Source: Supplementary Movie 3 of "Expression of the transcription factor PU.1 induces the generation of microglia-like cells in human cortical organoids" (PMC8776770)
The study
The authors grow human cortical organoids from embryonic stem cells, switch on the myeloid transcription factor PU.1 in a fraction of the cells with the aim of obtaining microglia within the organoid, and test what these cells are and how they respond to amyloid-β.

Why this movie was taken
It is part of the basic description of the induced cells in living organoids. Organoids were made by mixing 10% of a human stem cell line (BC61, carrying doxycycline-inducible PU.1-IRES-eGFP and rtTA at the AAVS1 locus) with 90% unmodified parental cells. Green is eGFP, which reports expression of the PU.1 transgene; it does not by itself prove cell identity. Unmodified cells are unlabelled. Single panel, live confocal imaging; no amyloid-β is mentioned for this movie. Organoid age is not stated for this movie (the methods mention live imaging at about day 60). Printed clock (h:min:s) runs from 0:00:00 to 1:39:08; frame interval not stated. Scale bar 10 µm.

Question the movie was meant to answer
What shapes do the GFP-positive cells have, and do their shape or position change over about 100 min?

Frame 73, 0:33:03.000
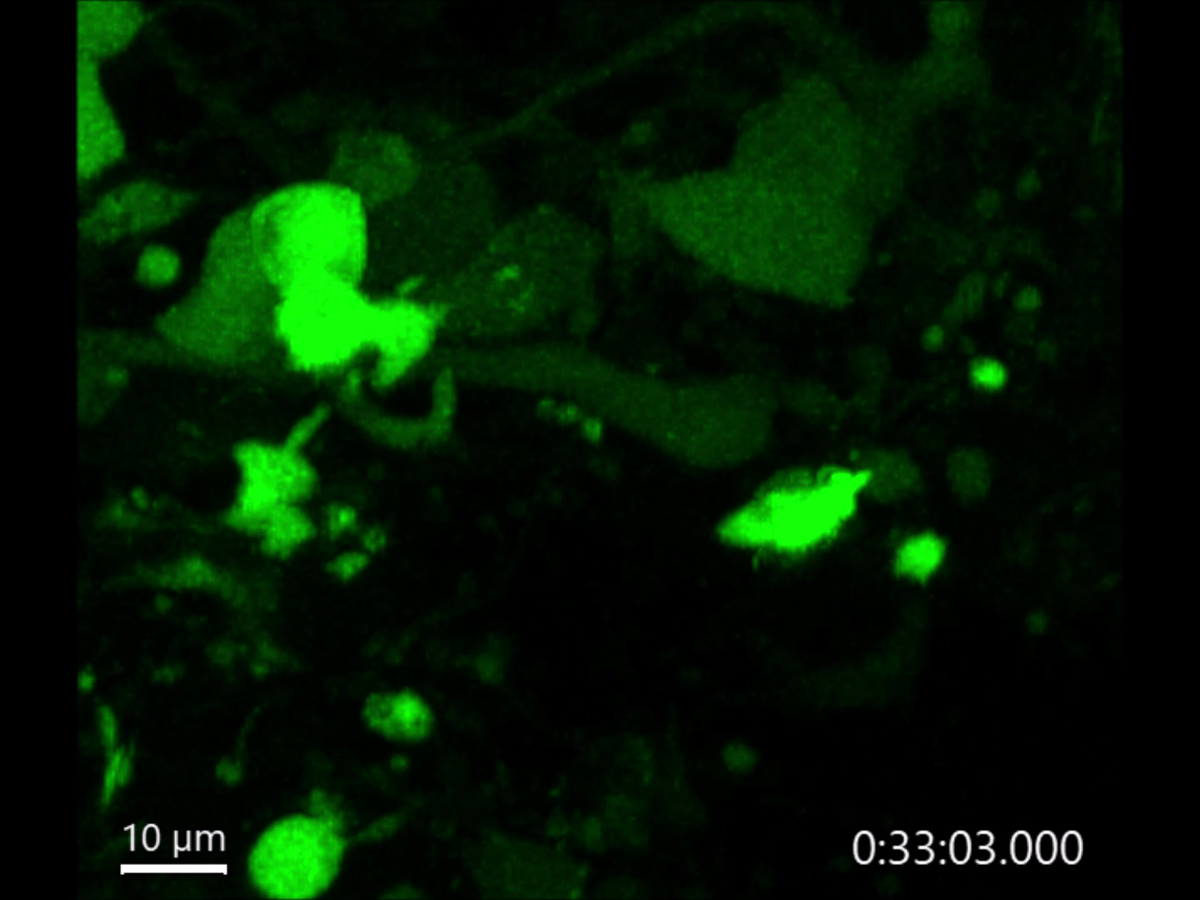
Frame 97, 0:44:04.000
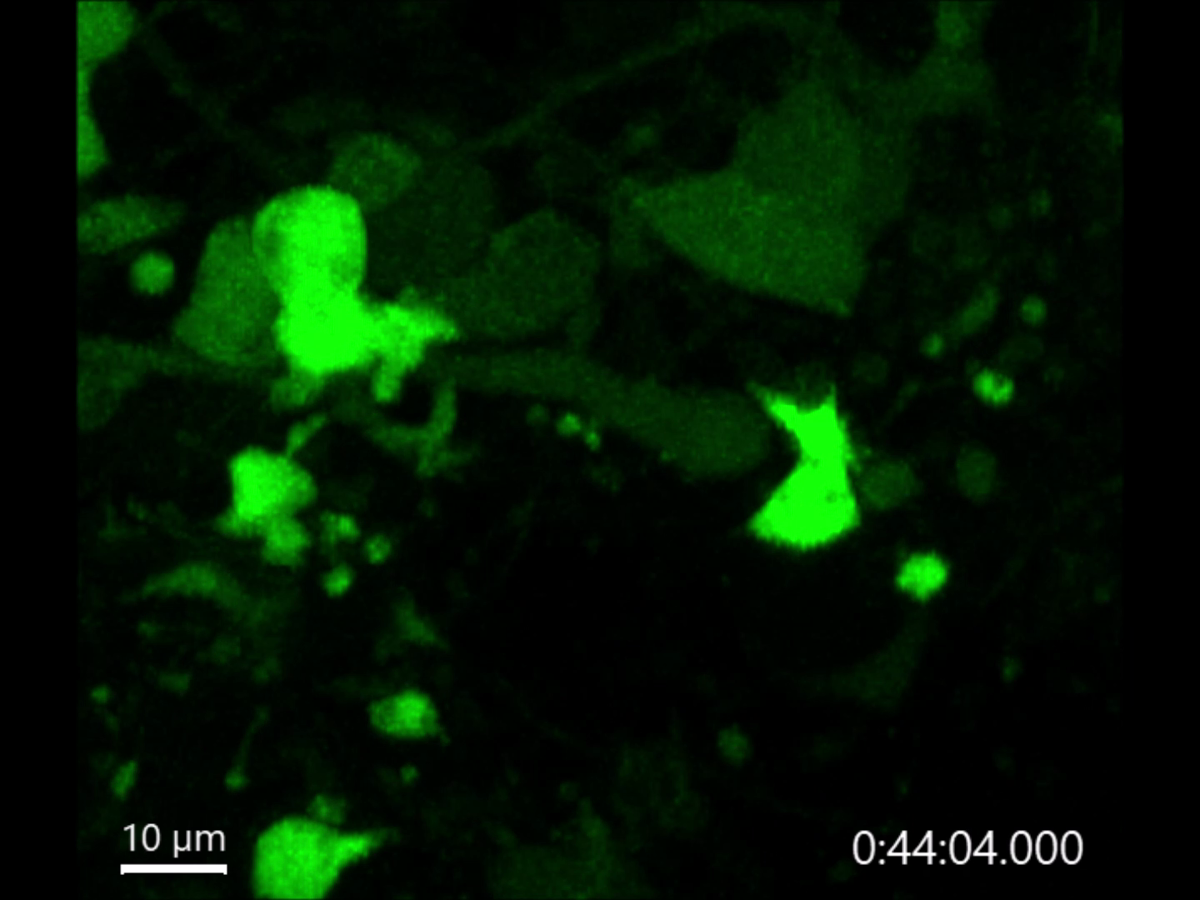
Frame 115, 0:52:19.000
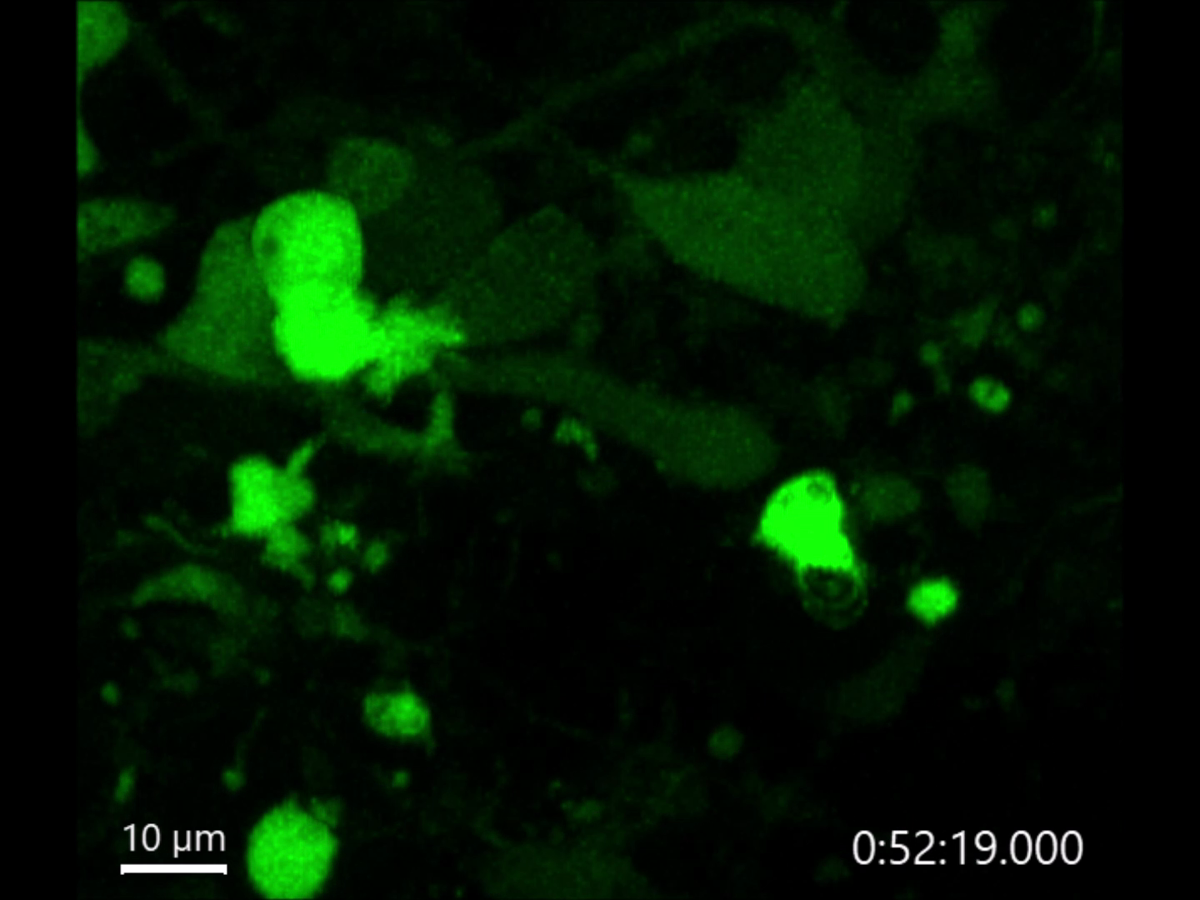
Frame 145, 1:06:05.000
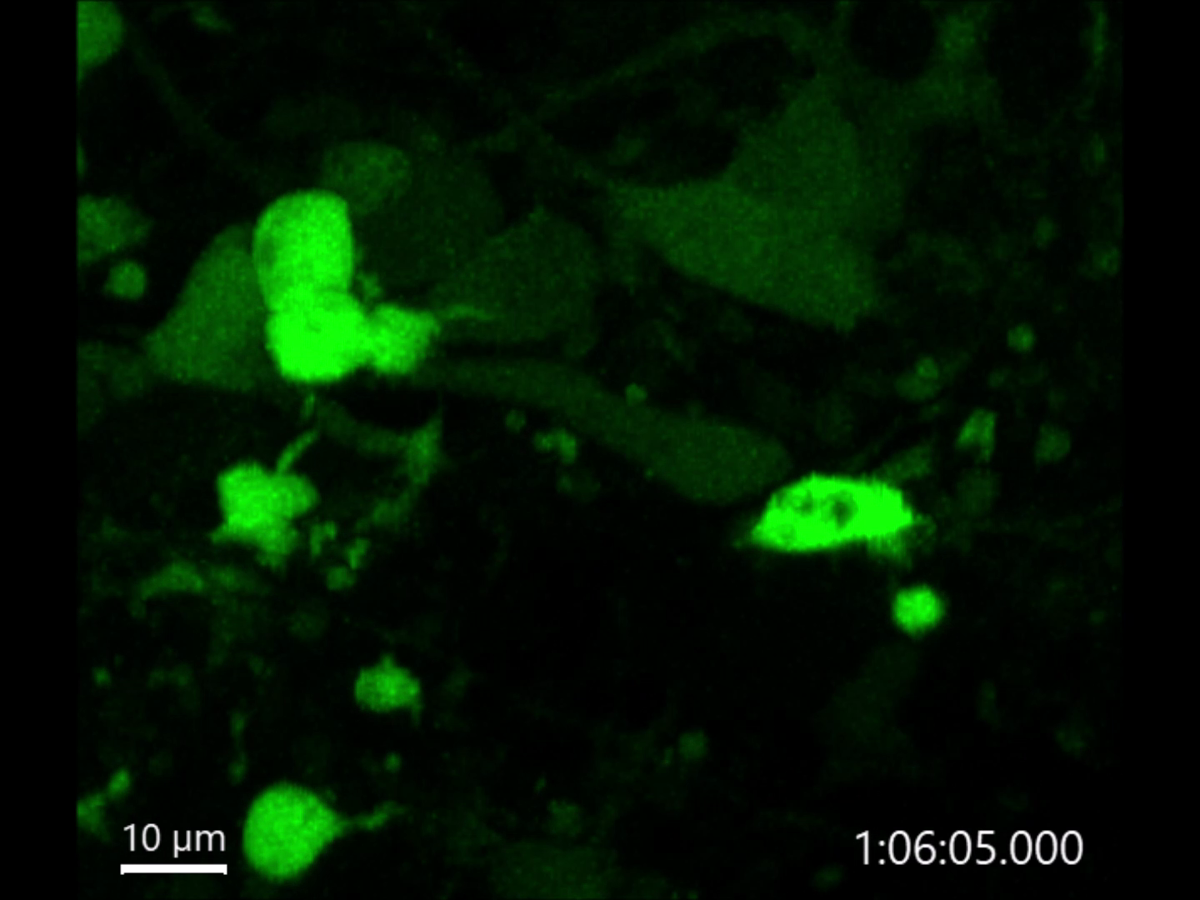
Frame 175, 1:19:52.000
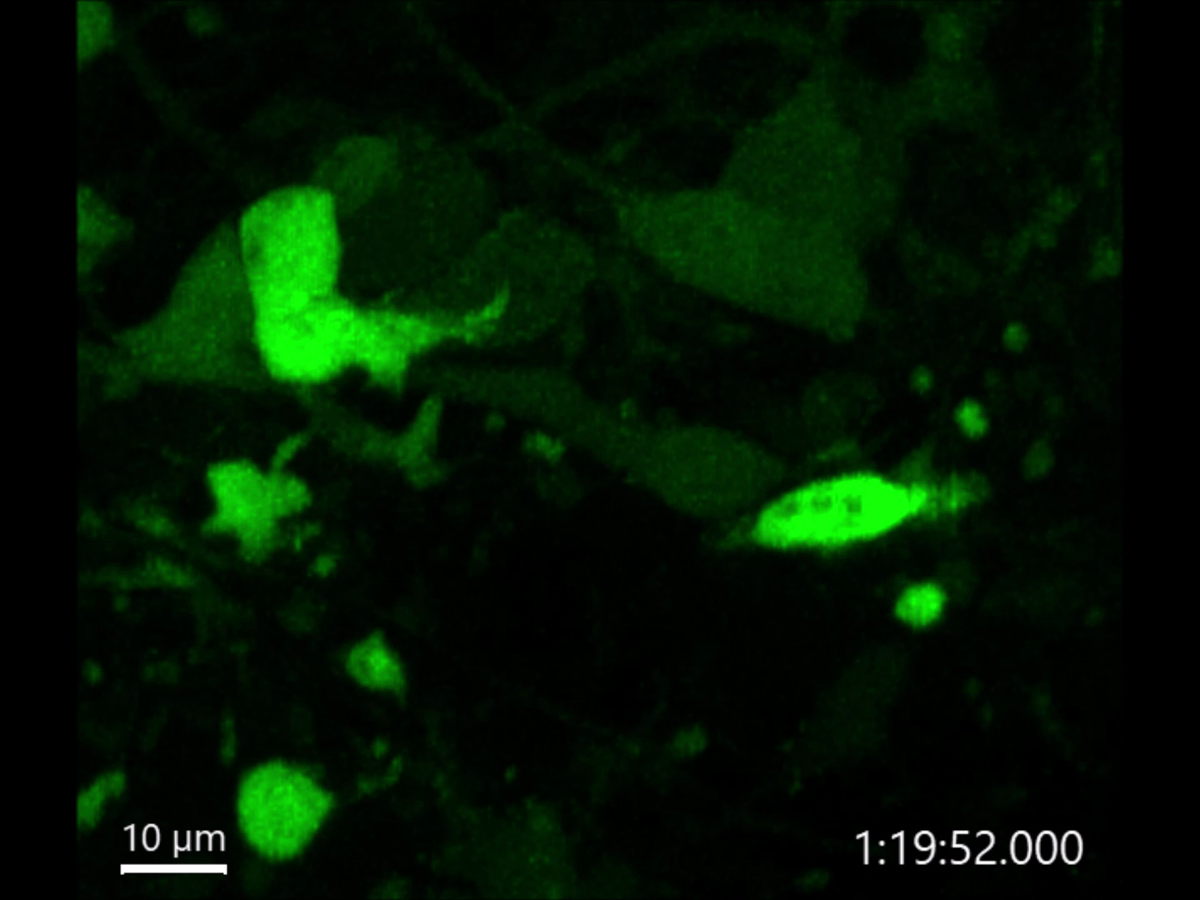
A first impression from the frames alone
A double-ringed cup about 6 µm wide forms and disappears within single sampling intervals. Seen: spikes fringe this side at 49:34. At 52:19 thin concentric eGFP rims bulge from the cell, with a dark interior and a sharp border against the body. At 55:05 the rims are gone and no large vesicle is left in the plane. A cytosolic bleb should fill with eGFP, so two thin shells suggest nested ruffles, or a cup around an unlabelled object such as a parental cell (90% of the starting mix) or its debris. Inference: this could be an abandoned phagocytic cup or a giant macropinocytic cup. A 2-3 µm eGFP-poor compartment appears at 1:03:20, but no continuity with the cup is visible. Uptake of unlabelled targets would be missed throughout this movie.

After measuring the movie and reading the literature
A brief ring-walled pocket on a microglia-like cell
In 1 of 37 images, one bright microglia-like cell in a human brain organoid shows a thin-walled pocket about 8 micrometres wide with rings inside; it most resembles the short-lived ruffles and cups such cells are known to make, but what it was, and whether it held anything, cannot be tested here.

No membrane label, depth series, target label or inhibitor exists for this movie, so the cause of the pocket is untested. What is seen is one event: in 1 of 37 images a bright microglia-like cell carries a ring-walled pocket, absent ~165 s before and after. It is about 8 um across, larger than reported, and its site brightens from 3.3 to 34.8 and back to 6.0. It has a central spot, an inner ring near 2.4 um radius and a broken outer rim near 4.3 um; both rings resolve in only 3 of 5 sectors, and the gaps are dim rather than empty. Neighbours did not jump or blur. An automatic ring count ranks this image first, but only modestly above others.

My best reading, about 55%, is a thin transient ruffle or macropinocytic-like cup. This cell shows fringes or veils in 7 of 18 enlarged images, and one smaller loop appears on a second cell. A filled bleb does not give dim interiors in a simple model; an eGFP-poor bubble could. A phagocytic cup on an unlabelled cell, about 20%, cannot be tested. Disappearance could mean collapse, closure or leaving the view, so 'abandoned' is not established.

The nested rings need not be two shells. Live imaging used z-stacks, and dim objects overlap in this movie, as in a projection, although dark holes inside the cell fit a thin section. In the model one hollow shell projected from coarse planes makes a spot or inner ring, but with the outer rim brightest, opposite to the data. So neither one nor two shells is shown. The later vacuole is real, but holes exist earlier and no continuity is visible.

Movie 4, the only other live movie, shows no such event in 16 images, though its cells move little. In the source paper I viewed Figs 1, 3, 4 and Supplementary Figs 1 and 5. Fig. 3c uses this field but skips 52 min; the text says only that cells are motile and dynamic.

The kind of behaviour is known. The nearest paper opened reports that 40% of zebrafish microglial cups abort; macrophage ruffles can collapse under PI3K inhibition, and Dictyostelium cups last 30-130 s. What remains new is only a possible single example in a human organoid. Its practical message is that one-colour imaging every 165 s cannot judge cups or unlabelled uptake.

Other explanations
1) Phagocytic cup on an unlabelled cell or debris, aborted or closed: ~20%. For: 90% of the starting mix is unlabelled; ~40% of zebrafish microglial cups abort. Against: no target visible (uninformative for an unlabelled one); a central green spot and inner rim are not expected of a plain cup on one dark object. Untestable here.
2) Closed bleb or swollen eGFP-poor bubble: ~12%. For: round and fast; a hollow shell projected from z planes can look ringed. Against: a cytosolic bleb should fill with eGFP, and the filled-sphere model never gives rings. An eGFP-poor bubble is not excluded.
3) Mainly an acquisition or projection product of one moving sheet: ~10% as the whole cause, probably contributing to ring number. For: live imaging was z-stack; dim objects visibly overlap in xy (a round cell over a dim cell at t19; a process over a dim cell at t31), which fits a projection or thick section; bands at a tip at t29 and comb-like edges at t30. Against: intracellular holes stay dark (minimum 60), which fits a thin section or shallow stack; no row-comb in this image.
4) Separate vesicle or fragment: ~3%. Bright arms run from the body around the inner dark zone, though continuity in depth is unproven.
Vacuole at 1:03:20: real (~3.6 um by threshold) but four image intervals later, and holes exist in this cell earlier, so a link to the cup is unsupported.

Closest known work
Nearest: PMC9674339 (opened by passages): zebrafish microglia start ~10 phagocytic cups per hour, almost 60% close and 40% abort. Same: brief microglial cup that disappears. Differs: membrane label, labelled corpses, 30 s imaging, many cells.
PMC8355319 (opened by passages): lattice light-sheet of macrophage macropinocytosis; curved ruffles collide, and under PI3K inhibition spheres collapse back. Differs: cultured cells, drug.
PMC7614961 (opened by passages): Dictyostelium cups live 30-130 s and can fail. Differs: organism.
PMC6001573 (opened by passages): NGF raises membrane dynamics and dextran uptake in mouse microglia. Differs: no single-cup imaging in passages read.
PMC8776770: source paper, opened. PMC7948798: abstract only, macrophage cups form in 2-3 min.
Left as new: only the setting, one possible example in a PU.1-induced human cell in an organoid.

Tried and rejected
Rejected: stage jump or defocus; simple repeat artefact, since repeats are 6-fold display copies and the structure is identical in frames 115 and 118; line comb in this image; pre-existing GFP-positive object at the site (background at t17); filled bleb in a simple model.
Not decisive: sawtooth-edge test hit its search limit and real edge shape; automatic two-rim count is modestly specific; section-versus-projection evidence conflicts, with overlaps for projection and dark holes for a thin section.
Mixed: single-shell projection model makes rings but with the wrong brightness order. First crop of the left cell missed the loop; redone.
Not run because impossible here: z separation, target label, inhibitor, faster imaging.

